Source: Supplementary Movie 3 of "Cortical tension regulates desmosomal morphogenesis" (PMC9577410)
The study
The authors lower actomyosin-dependent tension with drugs in cultured epithelial cells (human HaCaT keratinocytes and canine MDCK cells) and examine desmosomes, the cell-cell junctions that anchor keratin filaments, and the turnover of their proteins.

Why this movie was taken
It follows desmosomes live with a low dose of the myosin II inhibitor para-nitro-blebbistatin. One HaCaT cell expresses DspI-GFP (white), a fluorescent desmoplakin I, the plaque protein linking keratin to desmosomes; the paper identifies bright puncta at cell-cell borders as desmosomes. Neighbouring cells are untransfected and dark. The cell is at the periphery of a colony, which the legend places to the right. Single panel, maximum intensity projection of the 7 lowest planes (z = 0 to 3 µm). The printed clock runs from 00:00 to 59:30 min:s, about 30 s per frame. The label "+4 µM para-nitro-blebbistatin" is absent in the first frame and present in the last; the exact time of addition is not known here. Scale bars 1 µm and 10 µm.

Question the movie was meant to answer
How do the DspI-GFP puncta behave over time, before and after the label appears?

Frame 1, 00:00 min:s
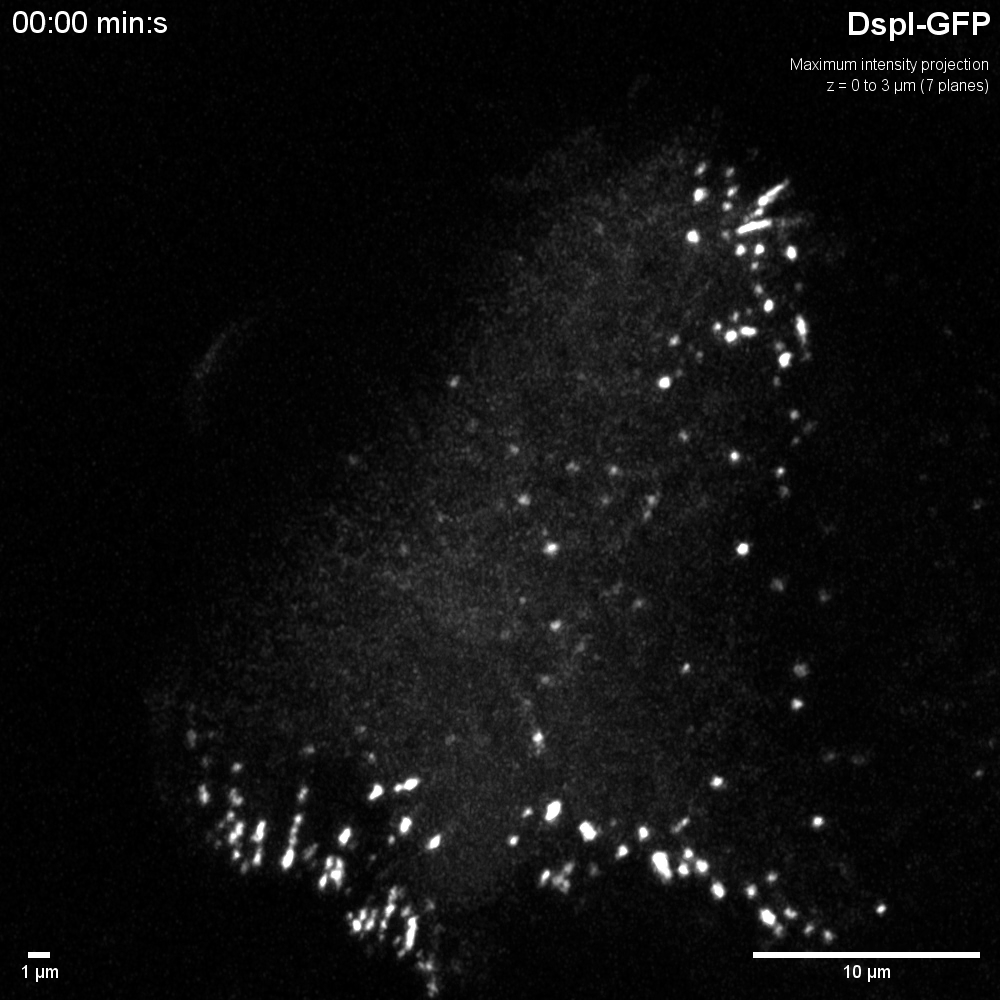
This HaCaT keratinocyte is held to its neighbours by desmosomes, in which cadherins (desmogleins and desmocollins) bridge the two membranes and plakoglobin and plakophilins link their tails to desmoplakin, which anchors keratin filaments. Desmosomes are not static: in other work at the edge of HaCaT colonies, new desmoplakin clusters form at the outer ends of cell-cell borders, start keratin filaments within minutes, and later fuse as their filaments merge (PMC7010626). Actomyosin probably helps move them. Para-nitro-blebbistatin inhibits myosin II, so the experiment asks how much desmosome behaviour depends on that contractility.

Here the drug label is absent, so this is the baseline. The cell has already built desmosomes where it meets its untransfected neighbours: DspI-GFP marks bright puncta along these borders, while the colony-free edge has almost none, as expected where there is no partner cell. Puncta are densest near both ends of the contact zone, where the borders approach the free edge. Several there are elongated or lined up in short rows running across the border, which suggests alignment with overlapping membranes or with pulling filaments, though one frame cannot show tension. Fainter dots over the cell body could be desmoplakin particles in the cytoplasm, internalised plaques or contacts with an overlapping neighbour; the diffuse haze is probably unassembled desmoplakin.

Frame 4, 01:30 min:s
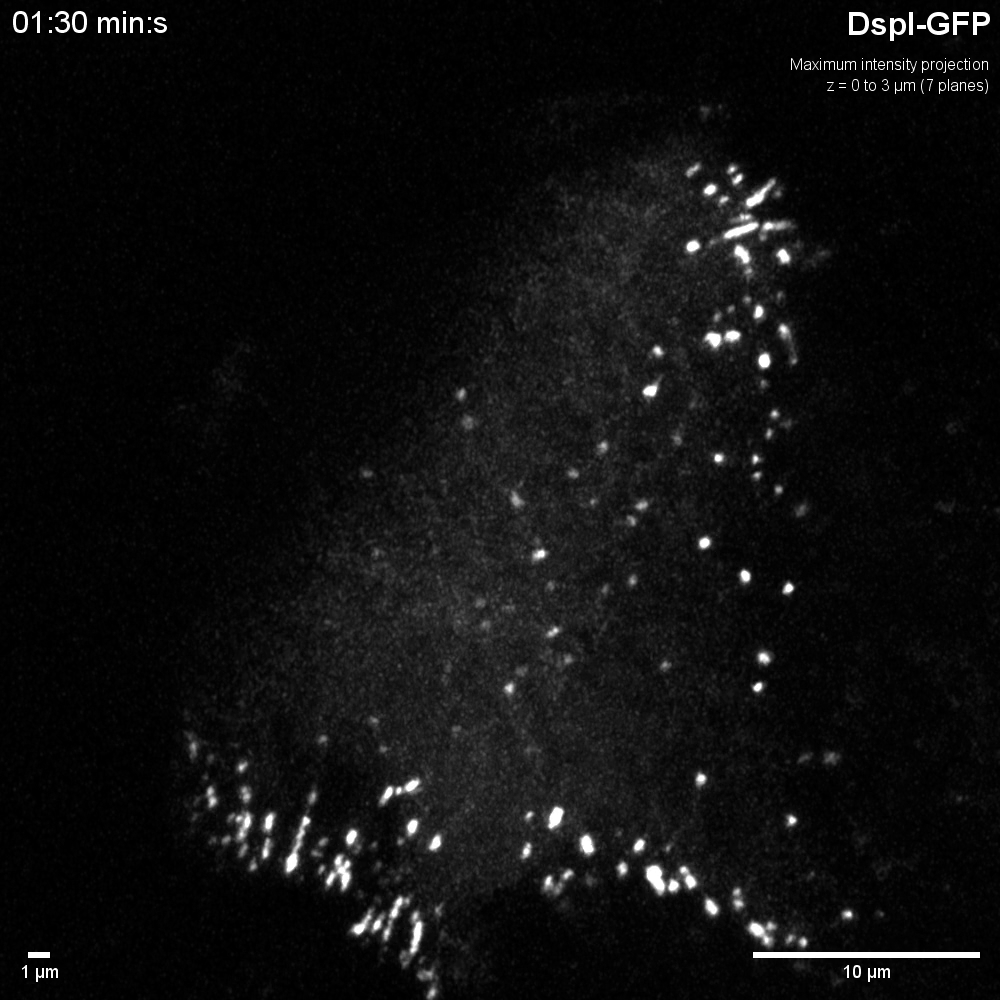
Before any drug label appears, the cell is already moving its desmosomes, and its colony-side border is shifting toward the cell body. DspI-GFP puncta along the middle of that border travel inward by roughly 1.5 to 2 µm in 90 s, step by step in every frame, while keeping their spacing. This suggests that the junctions are carried together with the membrane and cytoskeleton rather than moving independently. The dense cluster near the lower free edge moves only slightly inward, and the neighbouring part of the lower border shifts slightly away from the cell body, so whole-field drift cannot explain the motion. Actomyosin contraction or keratin pulling could drive it, but so could a neighbour advancing at this contact.

Most bright puncta persist, and the rods at the upper end stay elongated, so there is no broad desmosome loss. Two or three dim border puncta brighten early; they may be gaining desmoplakin, or simply moving into the imaged 3 µm slab. The cell therefore has a mobile baseline against which to judge myosin inhibition.

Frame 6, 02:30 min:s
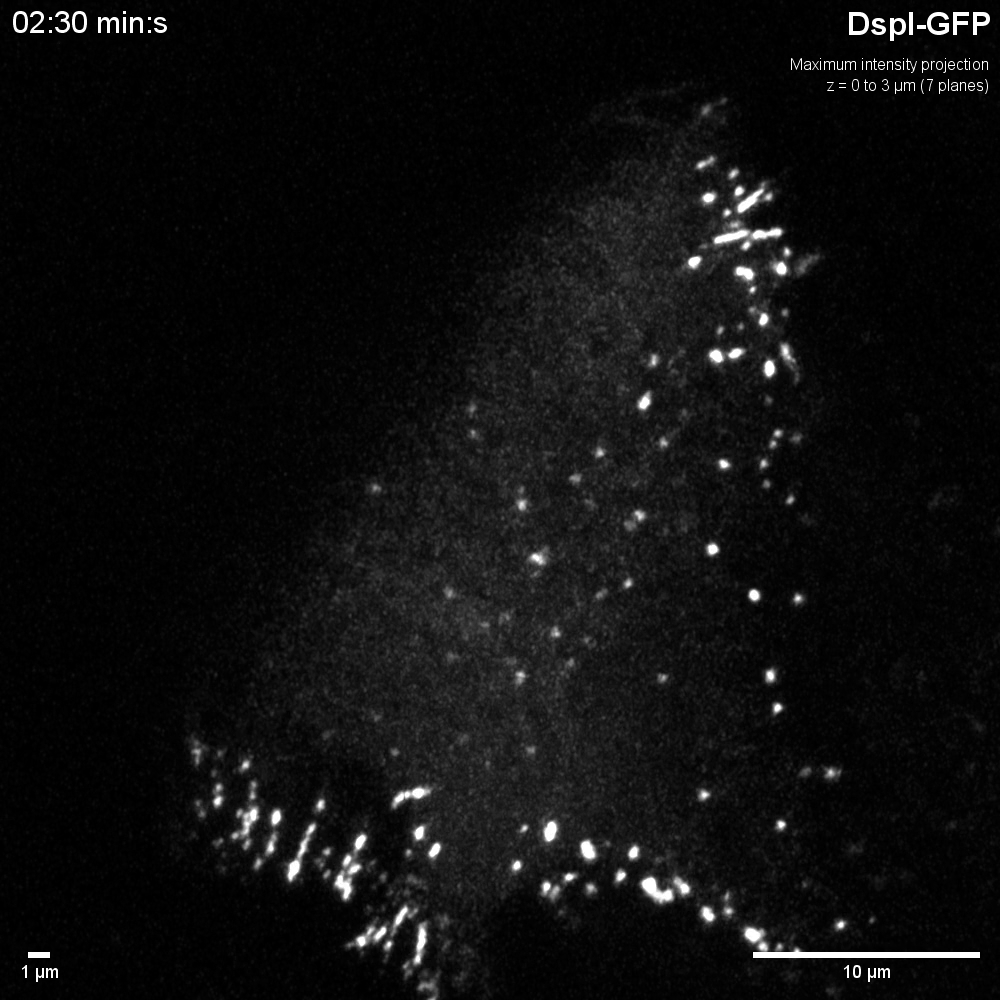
The cell is still rearranging its contacts without the drug label, but the inward travel of its mid colony-side border has not continued. Over these 60 s the DspI-GFP puncta there shift slightly back toward the colony and slide toward the cell's lower end, by roughly 0.4 to 1.2 µm, with their order preserved. Much of the cell shares some of the downward component, so stage or whole-cell drift may contribute, but neighbouring puncta move by unequal amounts. The reversal suggests a fluctuating balance of pull between this cell and its dark neighbours rather than steady retraction.

Desmosomes also draw closer locally: in the lower border's brightest cluster, adjacent plaques close up until their signals join, and the small row near the lower-left contacts becomes nearly continuous. This could be early fusion or merely crowding below the optical resolution. Bright plaques otherwise persist, so desmosomes remain stable while moving.

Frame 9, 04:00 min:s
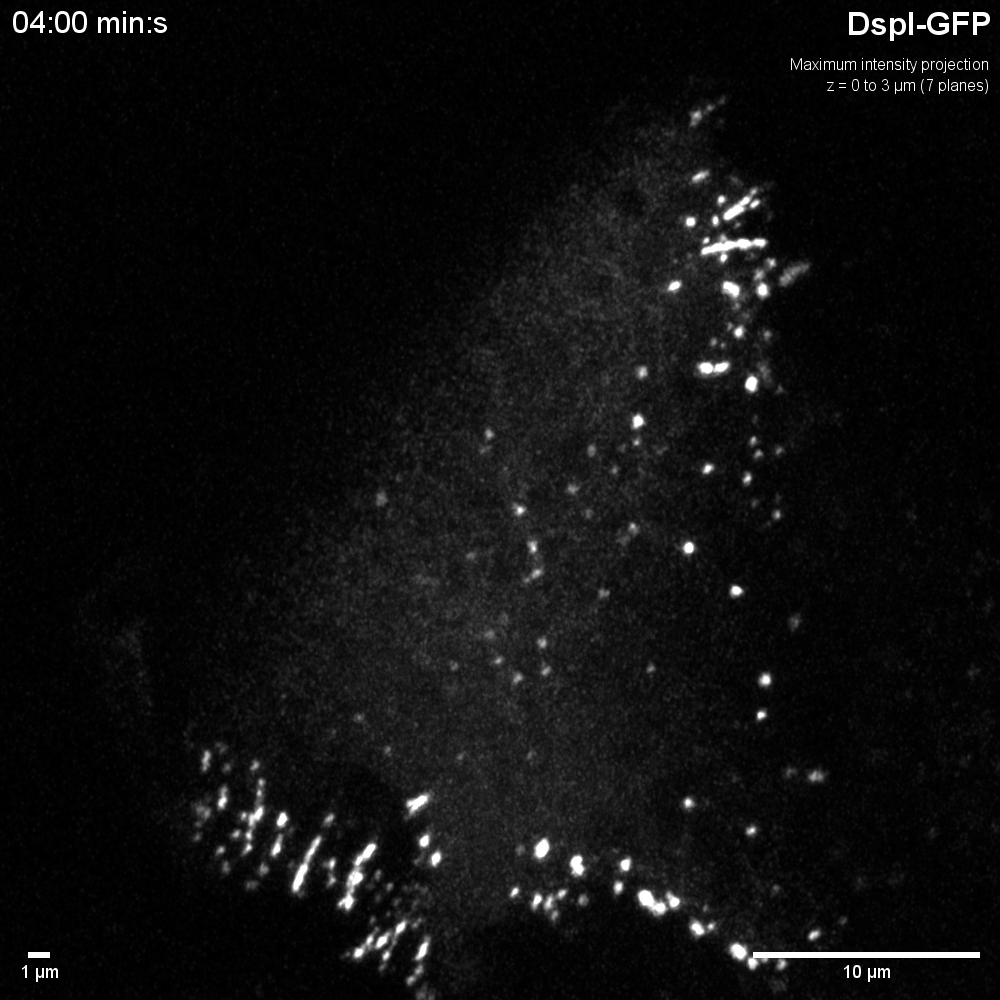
The cell's mid colony-side border is moving inward again, still without the drug label, which supports the earlier idea of a fluctuating pull between this cell and its neighbours. DspI-GFP puncta there shift about 0.7 to 1.3 µm toward the cell body. The lower-left contacts and some dots near the free edge shift slightly the opposite way, so the cell narrows. Its own contractility could do this, but so could a pushing neighbour. Both ends also shift downward, perhaps partly by drift.

At the upper tip, a faint trace of about 02:30 sharpens into distinct puncta about 3 µm beyond the existing cluster, where the border meets the free edge. They brighten from frame to frame, so this is a plausible site of new desmosome assembly, although entry into the imaged slab is possible.

Desmosomes are also consolidating. Two end-to-end rods at the upper end close their gap by about 03:30, a close pair below them comes into contact, and the arc near the lower-left contacts compacts into one short plaque. Persistent joining favours fusion, though resolution still limits the claim.

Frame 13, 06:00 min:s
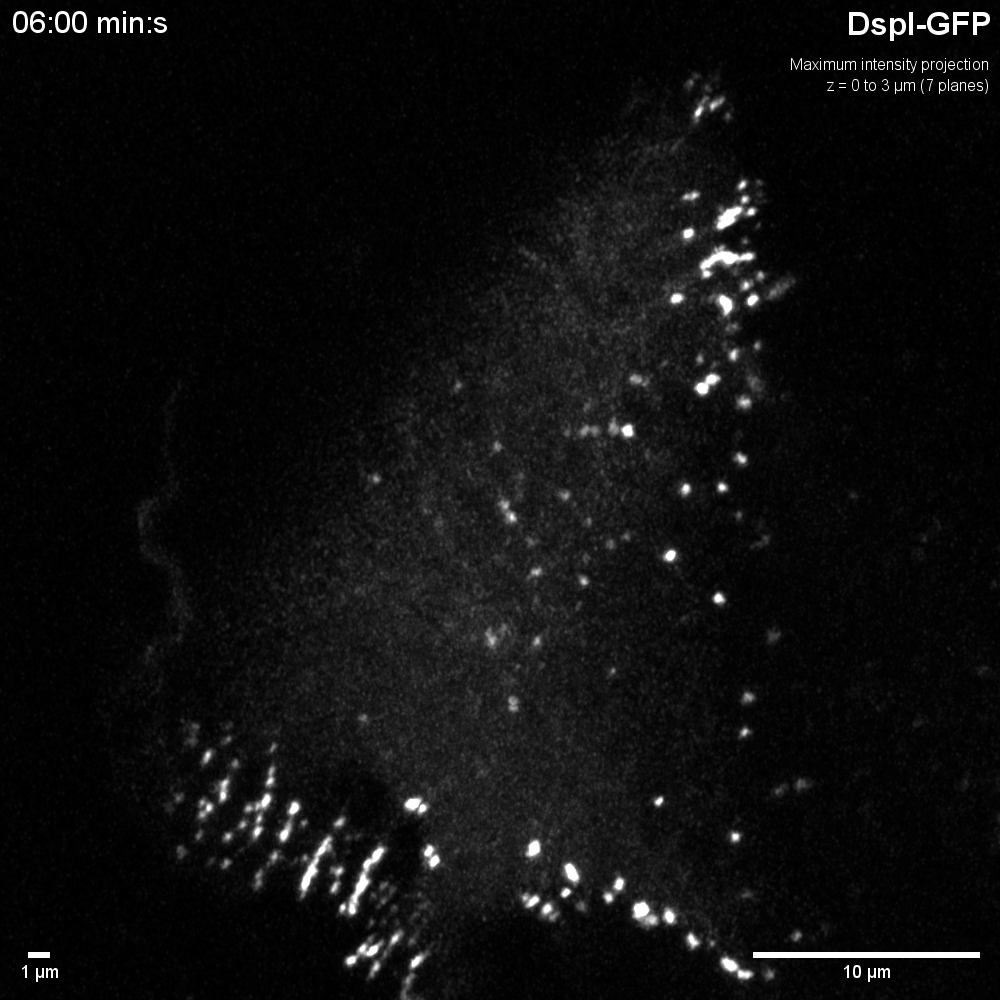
The cell keeps drawing its colony-side border inward before any drug label appears. Mid-border DspI-GFP puncta travel about 0.8 to 1.3 µm toward the cell body and lower end in two minutes. Most lower-left desmosomes move the opposite way, 0.4 to 1 µm toward the cell body and upper end, so uniform drift cannot explain both. The outermost lower-left puncta barely move, and several faint ones brighten there, so the group gains members at its outer margin while its inner rows are drawn in.

At the upper end the long, straight rod bends and shortens. It may have lost tension or been pulled unevenly, though tilt within the projection could also shorten it. The new puncta at the upper tip grow brighter and more numerous, supporting assembly there.

In the lower border's brightest cluster, one plaque is distinct again, so at least that apparent joining was probably crowding rather than fusion.

A wavy, faint ridge now runs along the colony-free side, supporting a ruffle on a thin lamella. Faint cytoplasmic dots line up behind a bright punctum, probably along a shared keratin filament.

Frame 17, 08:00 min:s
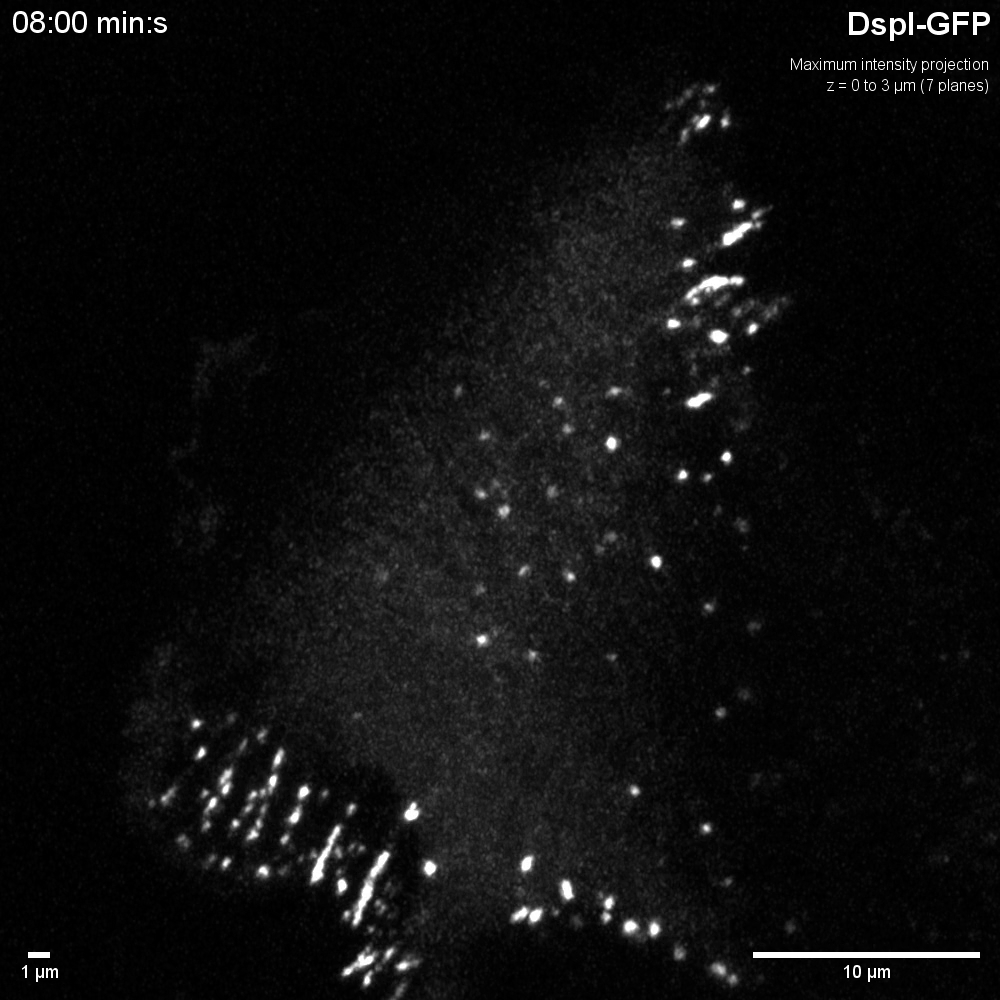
Without the drug label, the cell is now shortening its colony-facing border as well as drawing it inward. DspI-GFP puncta at the upper end travel about 1.2 µm down toward the cell middle, while some mid and lower ones move 0.4 to 0.9 µm the other way. Such opposed motion rules out drift alone and suggests contraction along the contact, though neighbours could also compress it.

At the upper end, the bent plaque becomes a smoother, slightly longer arc and the rod above it straightens, consistent with renewed pull or with small plaques joining. The close pair below stays merged as one short rod, strengthening the case for fusion. Several mid- and lower-border puncta dim, by losing desmoplakin or leaving the imaged slab.

The cytoplasmic row breaks up within 30 s, weakening my shared-filament reading, while a dim cytoplasmic cluster nearby resolves into one brighter dot. The colony-free ridge draws back toward the cell and fragments, as a ruffle would.

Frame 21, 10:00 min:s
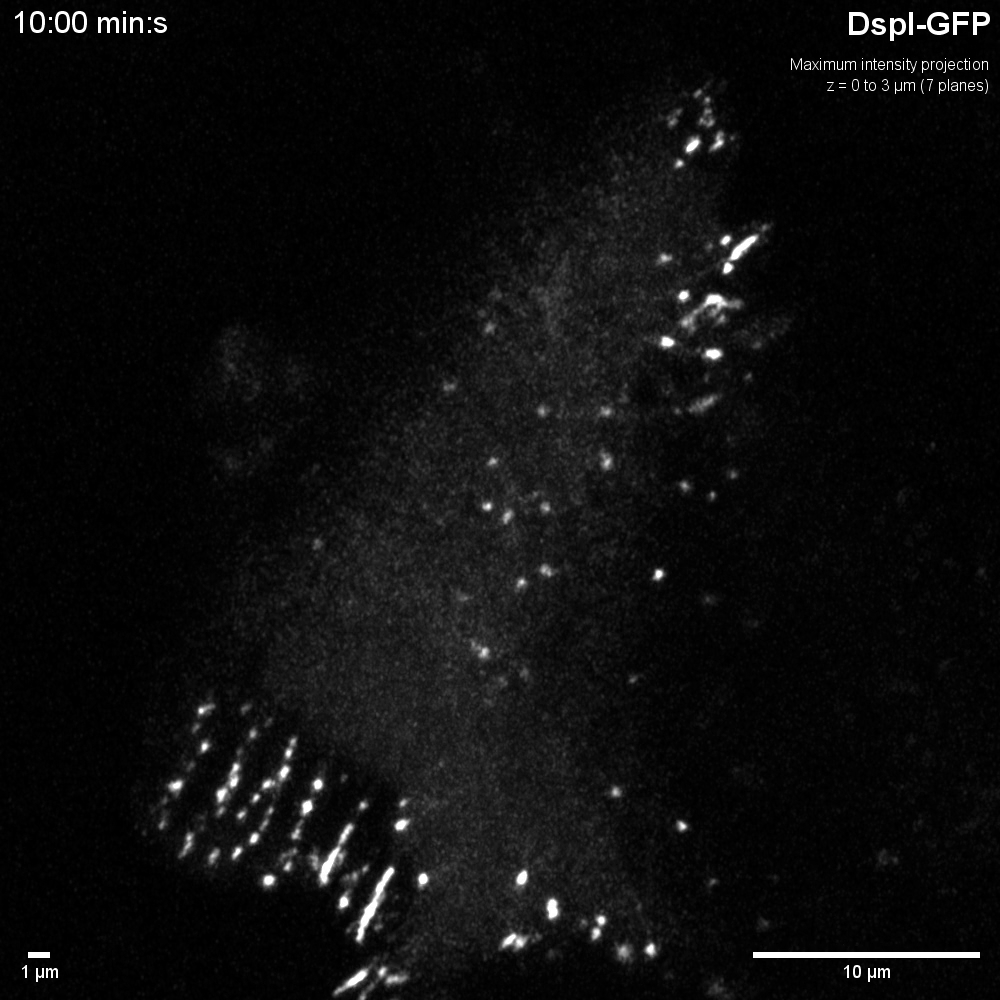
Without the drug label, the cell is losing desmosomes from view along its colony-side border while it compacts its contacts. DspI-GFP puncta of the mid border fade almost in place, one after another, and their summed signal falls by about half in these two minutes; lower-border puncta dim too. The lower-left plaques stay bright, so bleaching or a field-wide focus change cannot explain it. Plaques may be disassembling, or this side of the cell may be lifting out of the imaged slab as it draws in.

Desmosomes at the upper end descend another 0.6 to 1.6 µm, and two puncta on the lower colony-side border move inward by about 1 µm. The lower-left rows become straighter and more parallel, probably aligned by pulling filaments. Contraction fits, though neighbours could also compress the cell.

Desmosome shapes remain reversible. The upper arc progressively loses its inner part, leaving a bright core with dim fragments, so the smoother arc was not a stable fusion. A dot separates at the inner end of the rod above in the last 30 s.

In that same 30 s, the short merged rod and several nearby puncta dim together, which favours lifting from the slab there.

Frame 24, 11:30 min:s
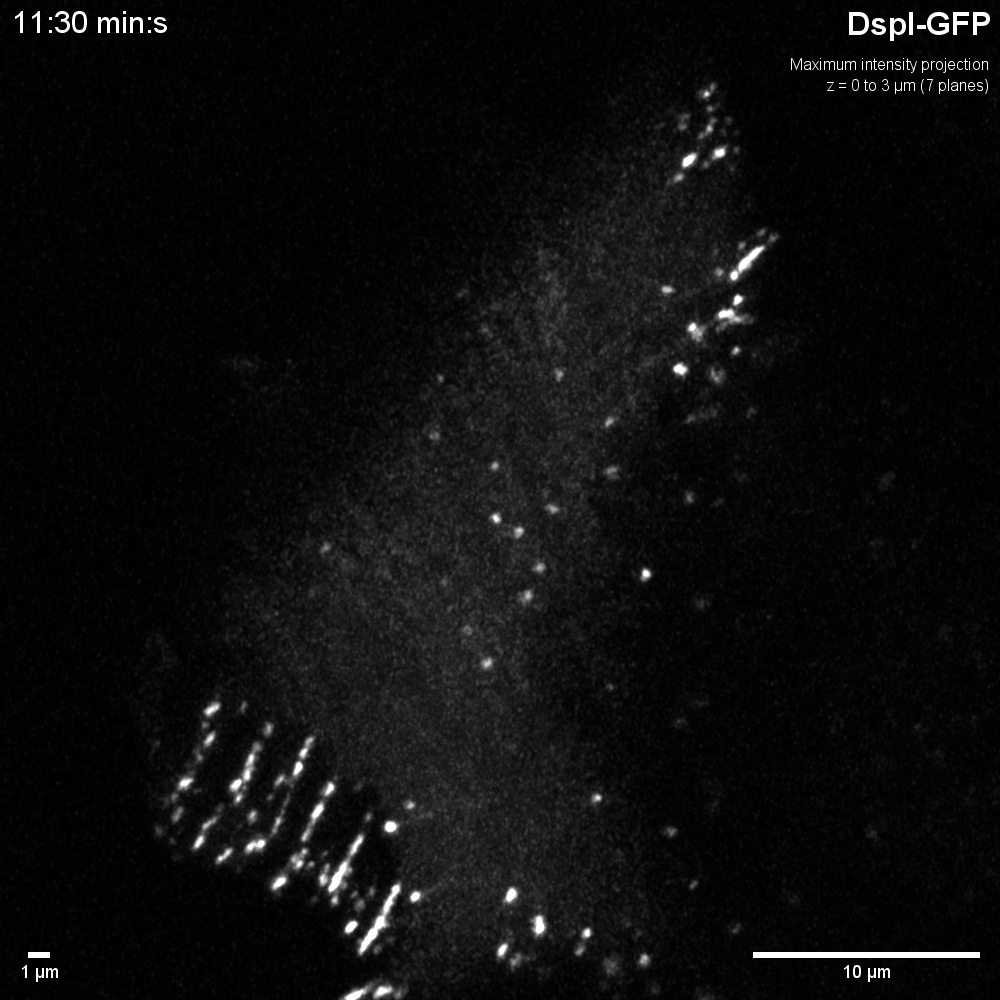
The cell keeps compacting from several sides, still without the drug label, and its colony-side border is now nearly bare. Of the mid-border DspI-GFP puncta, only a few remain, and the lower border thins as its plaques dim or pass out of view. This emptying therefore belongs to the baseline. It could be desmosome loss as the border retreats, or a border that has risen above the slab.

Desmosomes of the upper group descend a further 0.5 to 1.5 µm, and those on the lower colony-side border move inward by about 0.5 to 0.8 µm. Lower-left rows shift toward the cell while puncta beside the cell body shift toward them, so shared drift cannot explain everything. Contraction remains the simplest driver, with pushing neighbours still possible.

Under this narrowing, the lower-left rows gain definition: separate dots in one central row draw into a nearly continuous streak. Plaques may be aligning and joining along common pulling filaments, though crowding could look the same. At the upper end, the dot that had separated from the rod becomes continuous with it again, making a permanent split unlikely.

The ridge on the colony-free side nearly vanishes, suggesting that ruffling is transient.

